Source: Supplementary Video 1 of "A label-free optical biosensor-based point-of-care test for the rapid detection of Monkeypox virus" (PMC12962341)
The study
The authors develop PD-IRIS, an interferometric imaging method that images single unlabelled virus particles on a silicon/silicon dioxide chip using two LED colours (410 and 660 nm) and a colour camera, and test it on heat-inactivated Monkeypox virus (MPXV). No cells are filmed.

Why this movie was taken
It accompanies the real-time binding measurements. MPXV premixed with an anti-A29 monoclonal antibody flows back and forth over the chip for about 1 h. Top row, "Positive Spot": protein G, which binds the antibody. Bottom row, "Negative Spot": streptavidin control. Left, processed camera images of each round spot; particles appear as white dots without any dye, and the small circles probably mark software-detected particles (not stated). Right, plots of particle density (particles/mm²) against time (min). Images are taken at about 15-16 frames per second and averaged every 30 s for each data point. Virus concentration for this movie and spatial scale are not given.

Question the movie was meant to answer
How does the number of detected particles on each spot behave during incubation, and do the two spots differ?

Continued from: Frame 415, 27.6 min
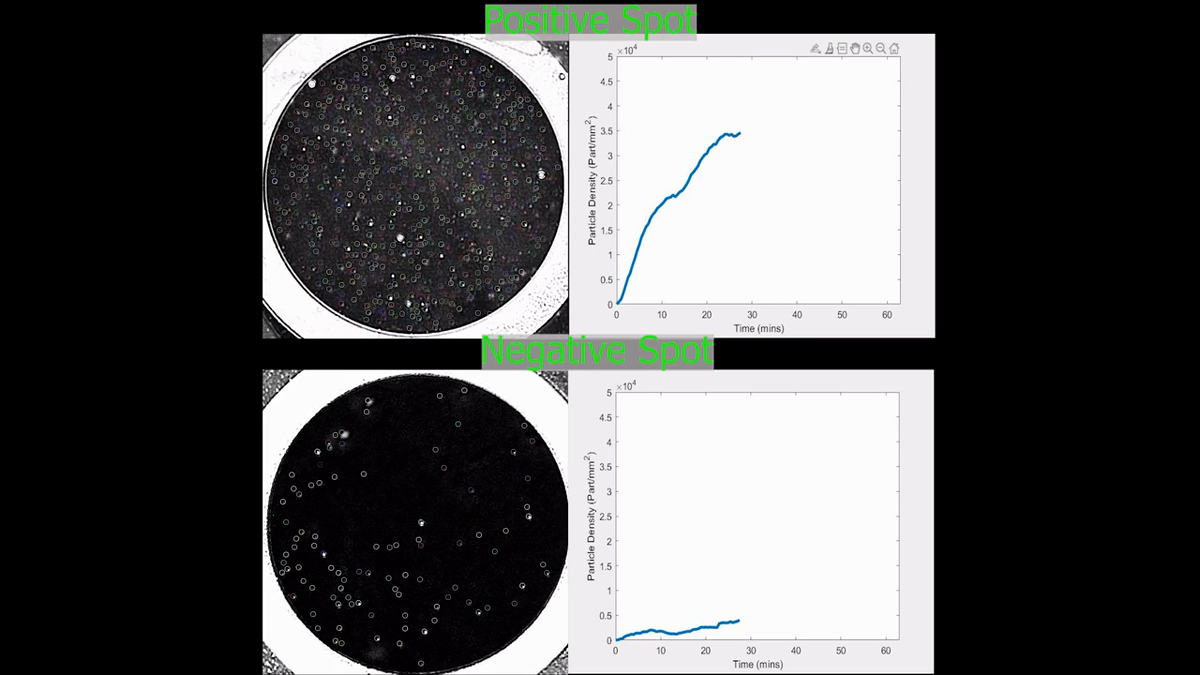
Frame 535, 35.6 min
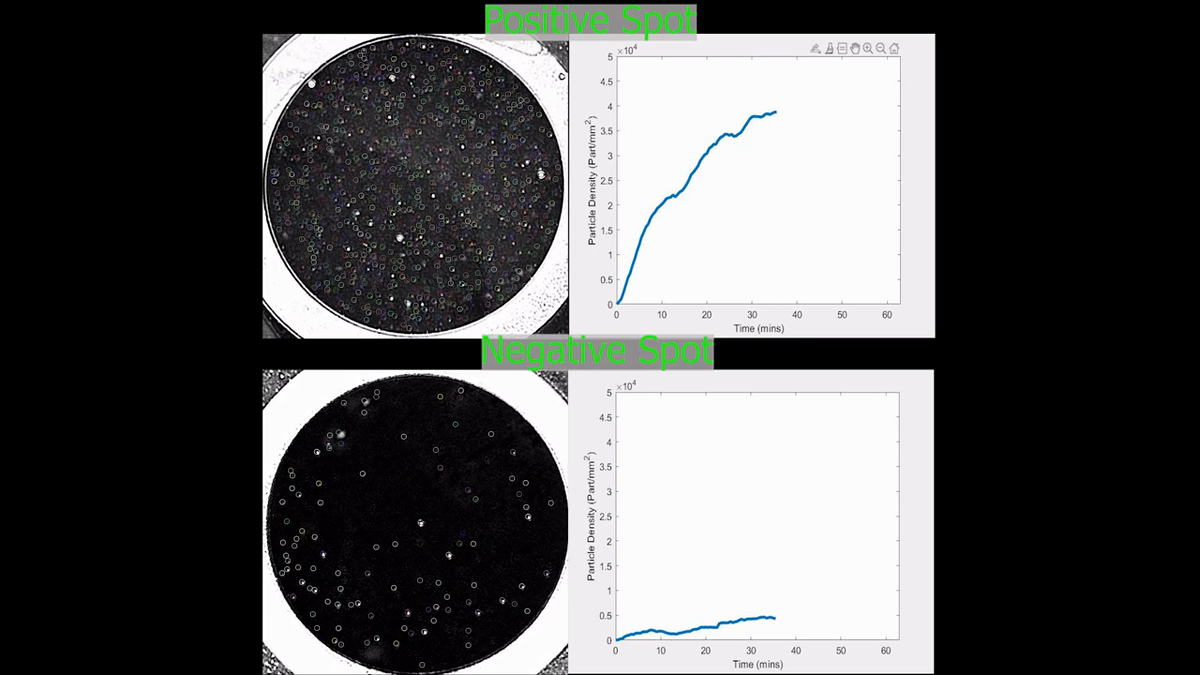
Protein G captures another burst of antibody-coated virions, so the stall near 25 min was not saturation. Its density climbs from about 34,500 to 37,800 particles/mm² by 30 min, at nearly the rate of the previous recovery, pauses until about 32 min, then creeps to about 38,800. Underneath this net rise its circled particles keep exchanging: roughly a third are gone after eight minutes, while the brightest nearly all stay. A growing captured population that loses a steady share of its members would lower the net rate without any site filling, although partial filling could add to it. The pauses and recoveries also fit intermittent delivery, perhaps from the back-and-forth flow. Dropouts among faint particles inflate the apparent exchange.

Streptavidin shows no matching burst. It rises slowly from about 3,900 to 4,700, then slips to about 4,400 as several candidates disappear, including a short row at its upper left. A bright particle that lands right of centre by 29 min stays, so nonspecific sticking includes both persistent and weakly held particles. Protein G's net gain is again several times larger, supporting specific capture, with the accumulated difference still about ninefold.

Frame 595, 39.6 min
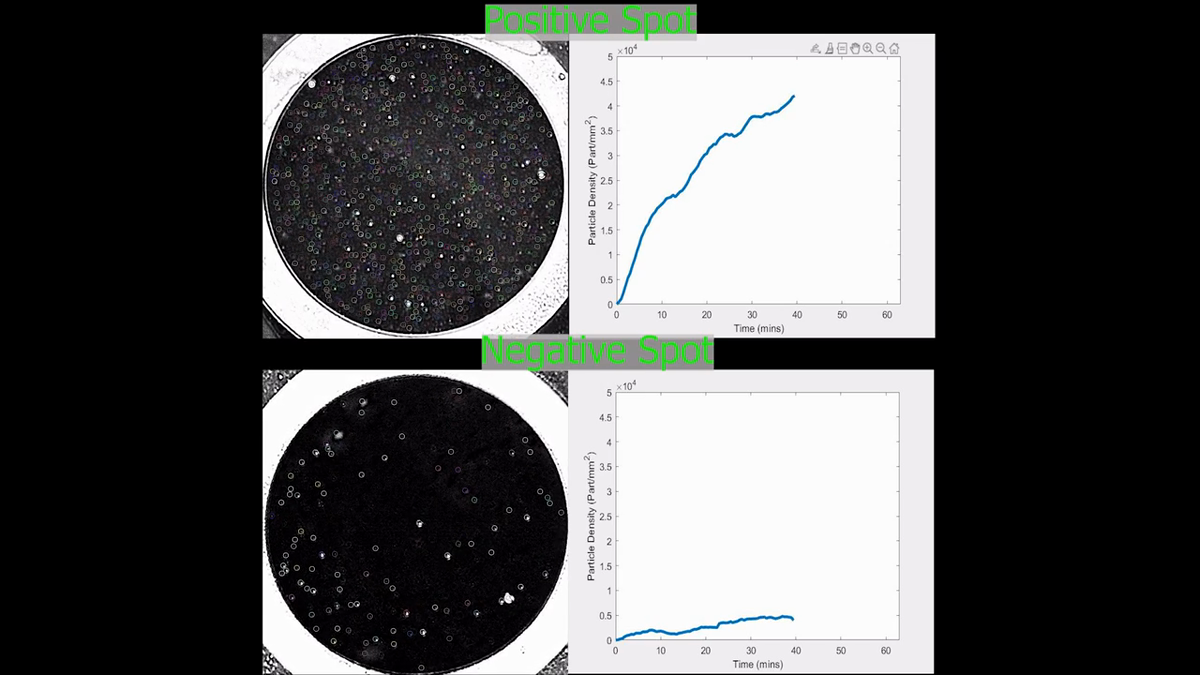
Protein G is capturing antibody-coated virions steadily again, so it still has usable Fc-binding sites after nearly 40 min. Its density rises from about 38,800 to 42,000 particles/mm², mostly after 36 min and at roughly 900 per minute. That is slower than the earlier recoveries, which allows for loss from a larger captured population, partial site filling or a thinning virion supply.

Streptavidin gains slightly, to about 4,800, then falls to about 4,200. New candidates settle toward its right edge and several of them stay, while others vanish from the lower middle of the spot late on. A large body, probably an aggregate or debris, lands at its lower right by 39 min and remains. It may have disturbed or masked nearby particles, but some losses lie well away from it, so weakly held particles probably also let go.

With one surface gaining while the other loses, shared delivery alone can't explain the interval. Retention doesn't obviously explain it either: about seven in ten circled particles last five minutes on both surfaces, so protein G's multivalent tethers do not show here as longer stays. Its advantage lies mainly in how many particles it captures. The ratio widens to about tenfold.

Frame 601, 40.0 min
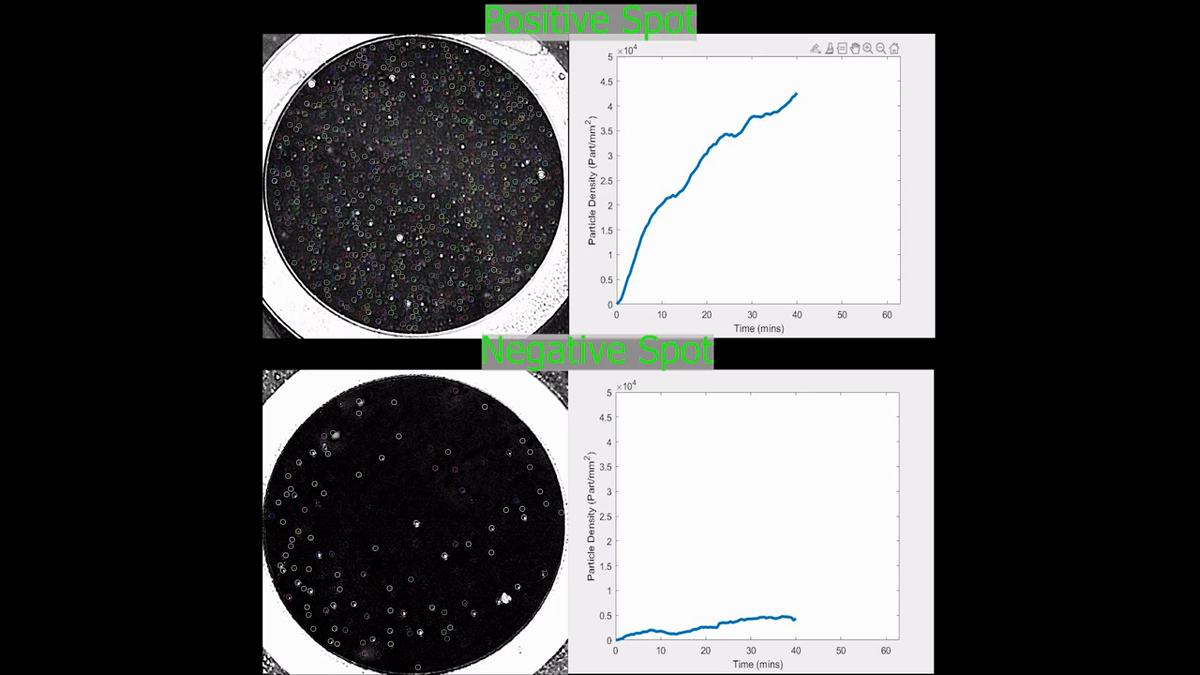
Protein G is still capturing antibody-coated virions at about the recent pace: its density rises by roughly 500, to about 42,500 particles/mm², and nearly all its circled particles stay in place. Usable Fc-binding sites and arriving virus therefore both remain at 40 min.

Streptavidin's recent decline stops and partly reverses, from about 4,200 to 4,300. A few candidates vanish, including one of a close pair near the right edge, while others appear, some beside the bright body at the upper left. Most candidates persist, as do the brightest particles and the large body at the lower right, so this is modest turnover rather than the start of wholesale release. The whole spot also shifts in the image, so faint particles may be crossing the detection threshold without binding or leaving.

That quick rebound makes streptavidin's brief fall weak evidence of real release. The sustained, roughly tenfold gap is the stronger evidence for specific capture.

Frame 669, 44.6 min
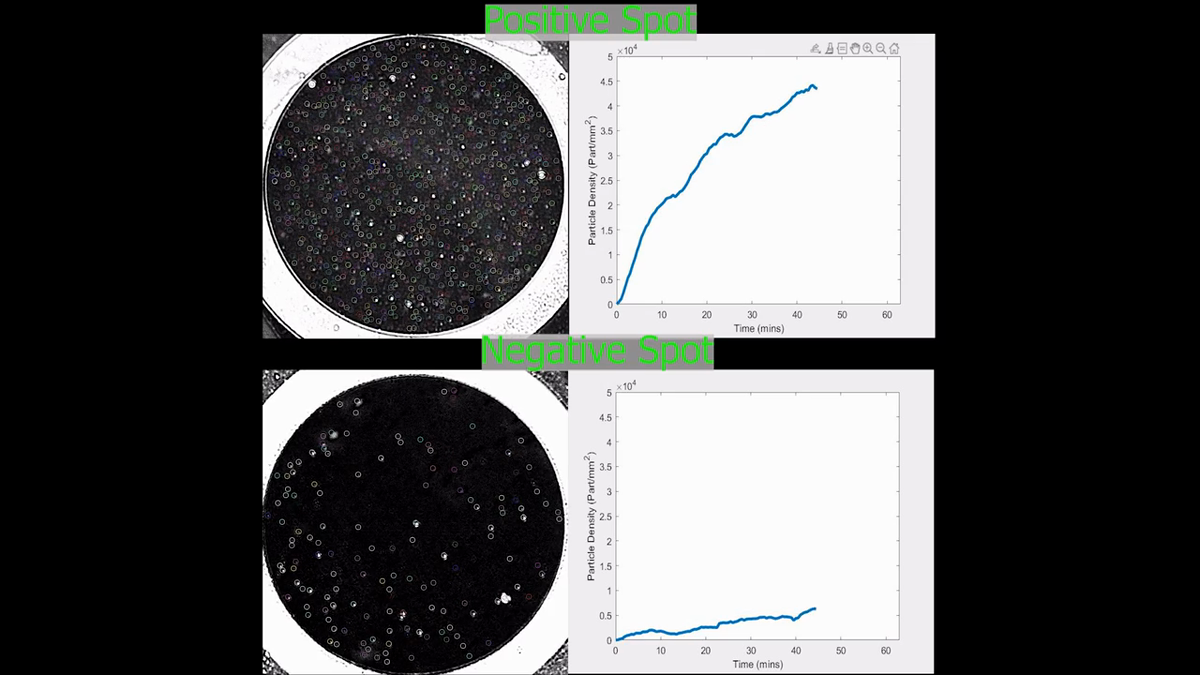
Streptavidin is now collecting particles clearly faster than protein G for the first time over a sustained stretch. Its density climbs from about 4,300 to 6,300 particles/mm², beginning just after 40 min. New candidates spread across the upper middle, centre, right and lower middle of the spot rather than gathering at one edge. Nearly all its circled particles stay for several minutes, so this is sticking that lasts rather than brief contact.

Protein G nets only about 1,000: it slows, rises to roughly 44,100 near 43.5 min, then dips to about 43,500. It has not stopped capturing. New circled particles still appear there, some of them bright, but about as many others disappear, so arrival and loss are coming into balance. A larger captured population losing a constant share would do this; fewer captures, through partial Fc-site occupancy, or undercounting where particles lie close together could contribute. The late dip is larger than the one near 25 min but only about one per cent, so it doesn't establish a change in release.

The ratio falls to about sevenfold, still favouring specific capture overall, but this interval's gain shows none. What streptavidin holds, virus or other material, remains unknown.

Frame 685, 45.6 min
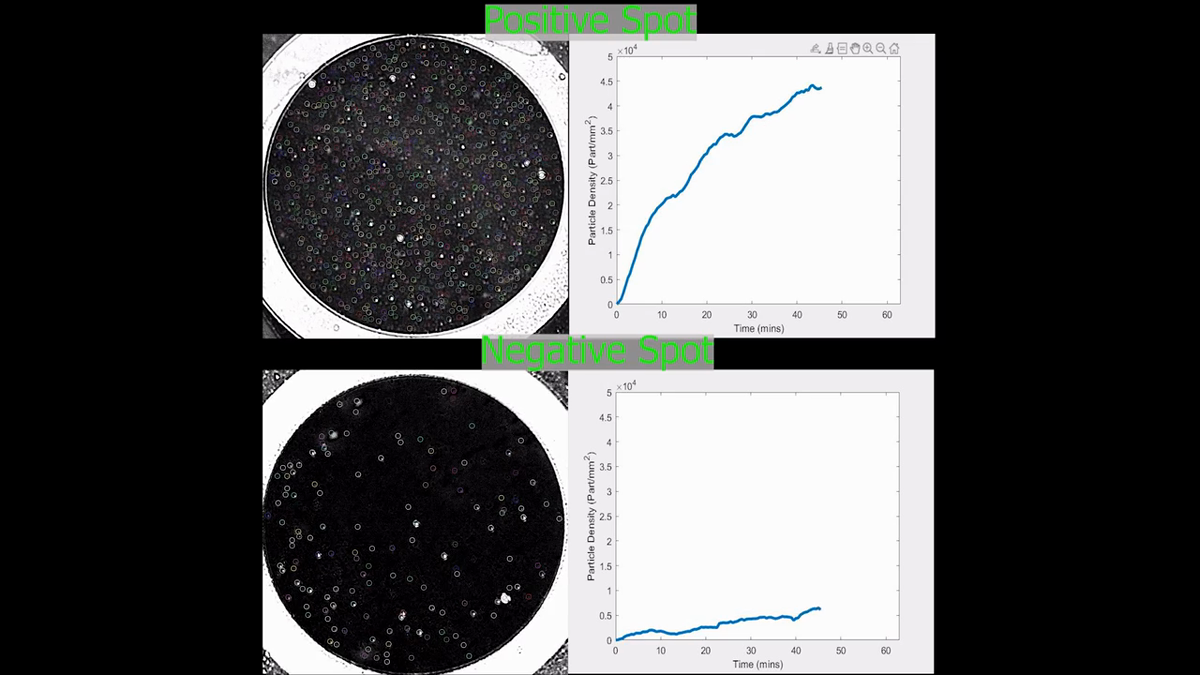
Both surfaces have nearly stopped gaining particles. The small dip on protein G ends, and its density holds near 43,500 particles/mm², with most captured particles still in place. Without continued net loss, the dip looks like wobble in the balance of arrival and loss rather than the start of wholesale release.

Streptavidin's recent rise levels off near 6,400, then slips to about 6,200. A new candidate appears just above the centre and stays, while several on the right disappear, including one from each of two close pairs, so some of what I called lasting sticking was only moderately stable. The streptavidin background briefly turned grainier and then cleared, yet the density barely moved, so background changes alone probably didn't create the preceding rise.

A simultaneous pause could mean weaker delivery, or release catching up with arrival on both surfaces. A minute is too short to distinguish these, and the roughly sevenfold difference remains.

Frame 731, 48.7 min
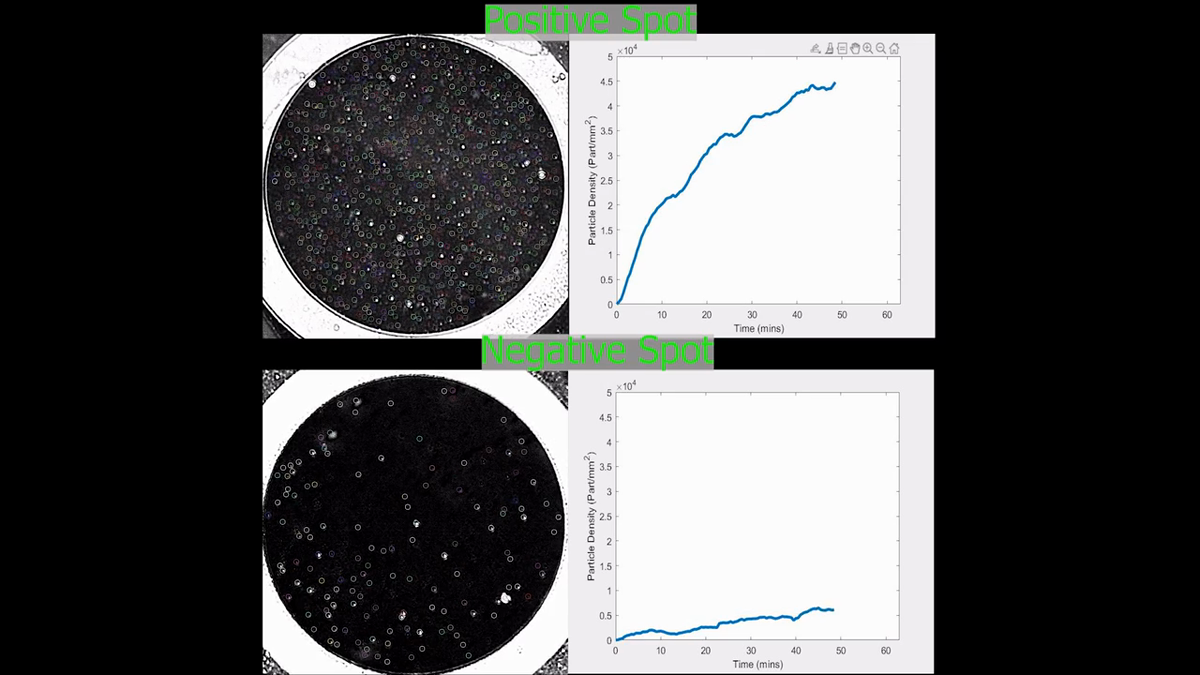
Protein G's density is edging up again after a stall of about four minutes, though its captured population never stopped exchanging. The density wobbles between about 43,300 and 43,900 particles/mm² until nearly 48 min, then climbs to about 44,700, slightly above the earlier peak. Most captured particles keep their places, but roughly one in five is replaced over three minutes, so newly captured virions are still finding usable Fc-binding sites. The rise rests on only the last few points and could still fade.

Streptavidin exchanges particles without net gain, slipping from about 6,200 to 6,000. A close pair in its upper middle and several others disappear, while new candidates appear near the top, just above the centre and by the right edge, and stay. Its circled particles last about as long as protein G's, so persistence no longer separates specific from nonspecific binding. Continued replacement on both surfaces favours release matching arrival over a halt in delivery, so the weaker delivery I suggested for the shared pause now looks less likely. Detection dropouts could contribute. The difference remains about sevenfold.

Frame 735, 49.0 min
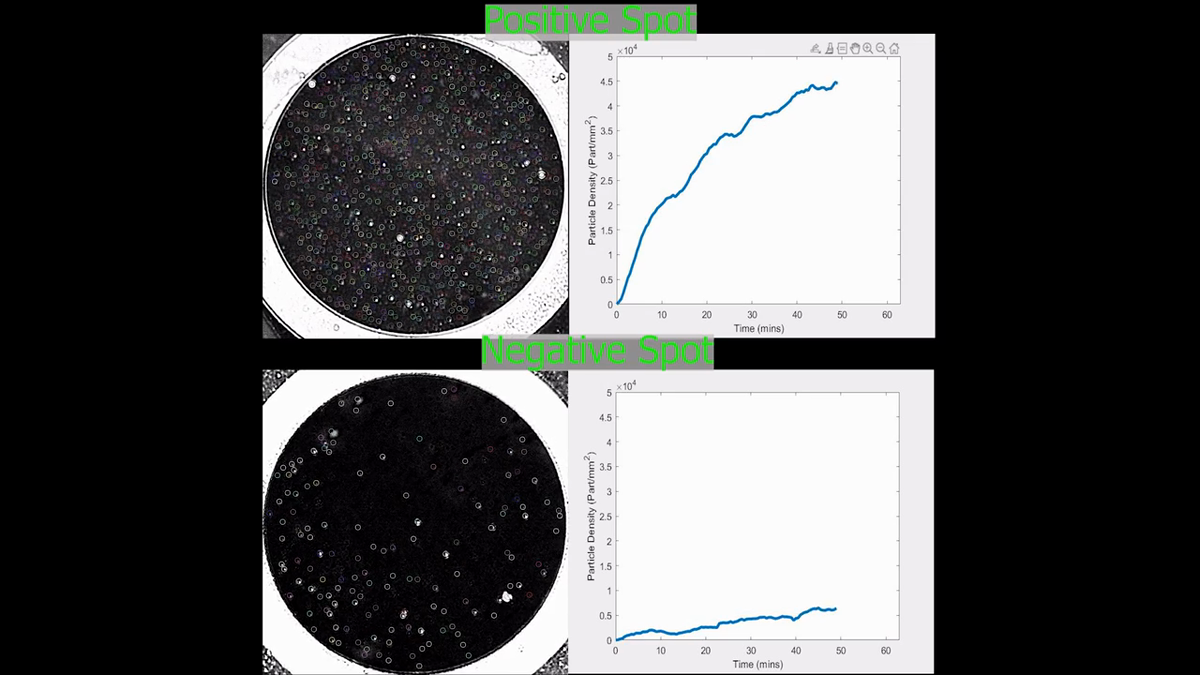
Protein G holds its recent gain but doesn't extend it: its density inches up to about 44,800 particles/mm², then eases to roughly 44,600. That last step is within the usual wobble. Nearly all its circled particles keep their places, but so do most on streptavidin, and a quarter of a minute is too short to test how firmly virions are tethered. Renewed net gain therefore remains unconfirmed.

Streptavidin edges up from about 6,000 to 6,300. The lower member of a close pair just above the centre disappears, while a few candidates appear, including one in the upper right, one beside an existing particle at the right edge and one in a close pair below the centre. This is the same slow exchange as before, now tipped slightly toward arrival. The spot also shifts a little in the image, so some faint particles may only have crossed the detection threshold. The roughly sevenfold difference is unchanged, and so brief an interval can't show whether delivery or release has altered.

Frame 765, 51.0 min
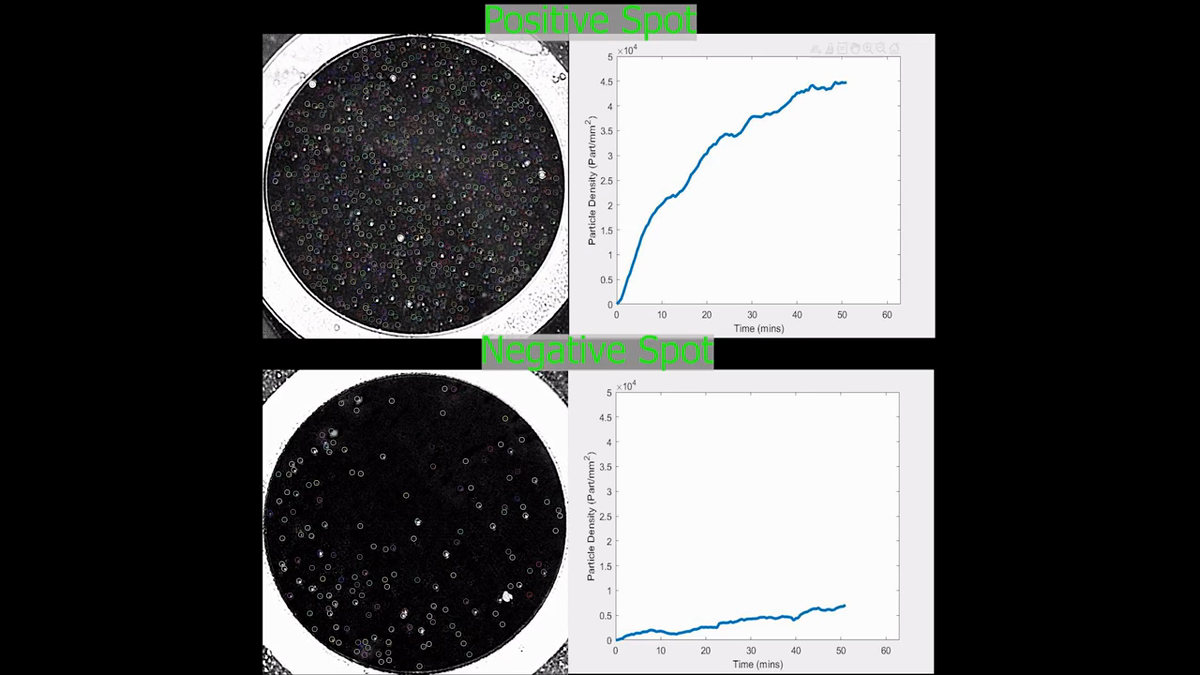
Protein G has held its small late gain without building on it. Its density stays near 44,700 particles/mm², and most circled particles keep their places. The rise just before 49 min was therefore a lasting step, not the start of another steep recovery. Only about 600 has been added since 43.5 min, making this the longest near-plateau so far. New circled particles nevertheless continue to appear in about the numbers that vanish, so the level density hides continuing capture.

Streptavidin tips further toward arrival, climbing from about 6,300 to 7,000, its highest value yet. New candidates appear near the top and around the hazy patch at the lower left, while one in the upper middle vanishes. The near balance of release and arrival I inferred at 48.7 min was thus temporary on this surface.

If these arrivals include virions, the sample isn't exhausted. Continued replacement on protein G means its Fc-binding sites aren't all blocked, so a balance of capture and loss fits the plateau more directly than full saturation; partial occupancy or undercounting among closely spaced particles could lower its height. The ratio slips to about six- or sevenfold through added nonspecific sticking rather than visible wholesale release from protein G.

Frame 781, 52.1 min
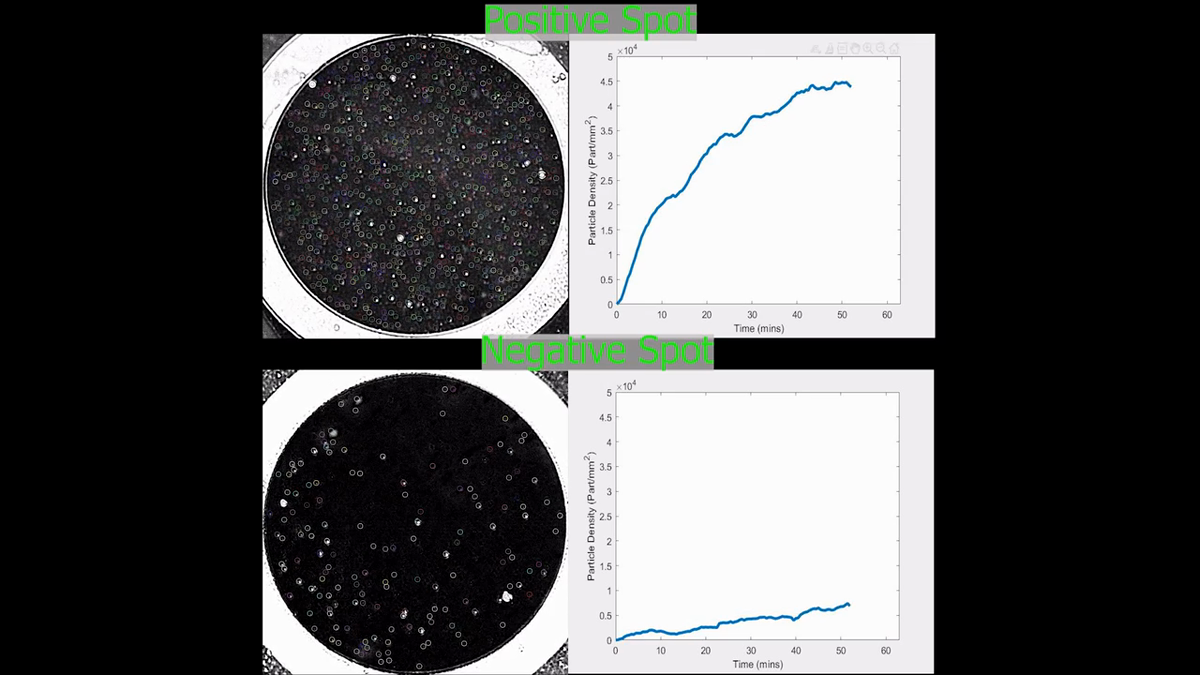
Protein G loses a little ground: its density falls from about 44,700 to 44,000 particles/mm², back near its 43.5 min level. Most circled particles keep their places, so there is no wholesale release. A few weakly tethered virions may have let go without being replaced, but the drop is only slightly larger than earlier dips that reversed, and missed faint or closely spaced particles could also produce it. The step I called lasting at 51 min has mostly been undone.

Streptavidin first gains, to about 7,300, then slips back to roughly 6,900. A new particle lands just above the centre and stays, while one near the top and one of a close pair at the right edge disappear late on. A large bright body, probably an aggregate or debris, also settles near its left edge, so material is still reaching this surface. It arrives after protein G's decline began, so it can't explain that start. The roughly sixfold difference persists.

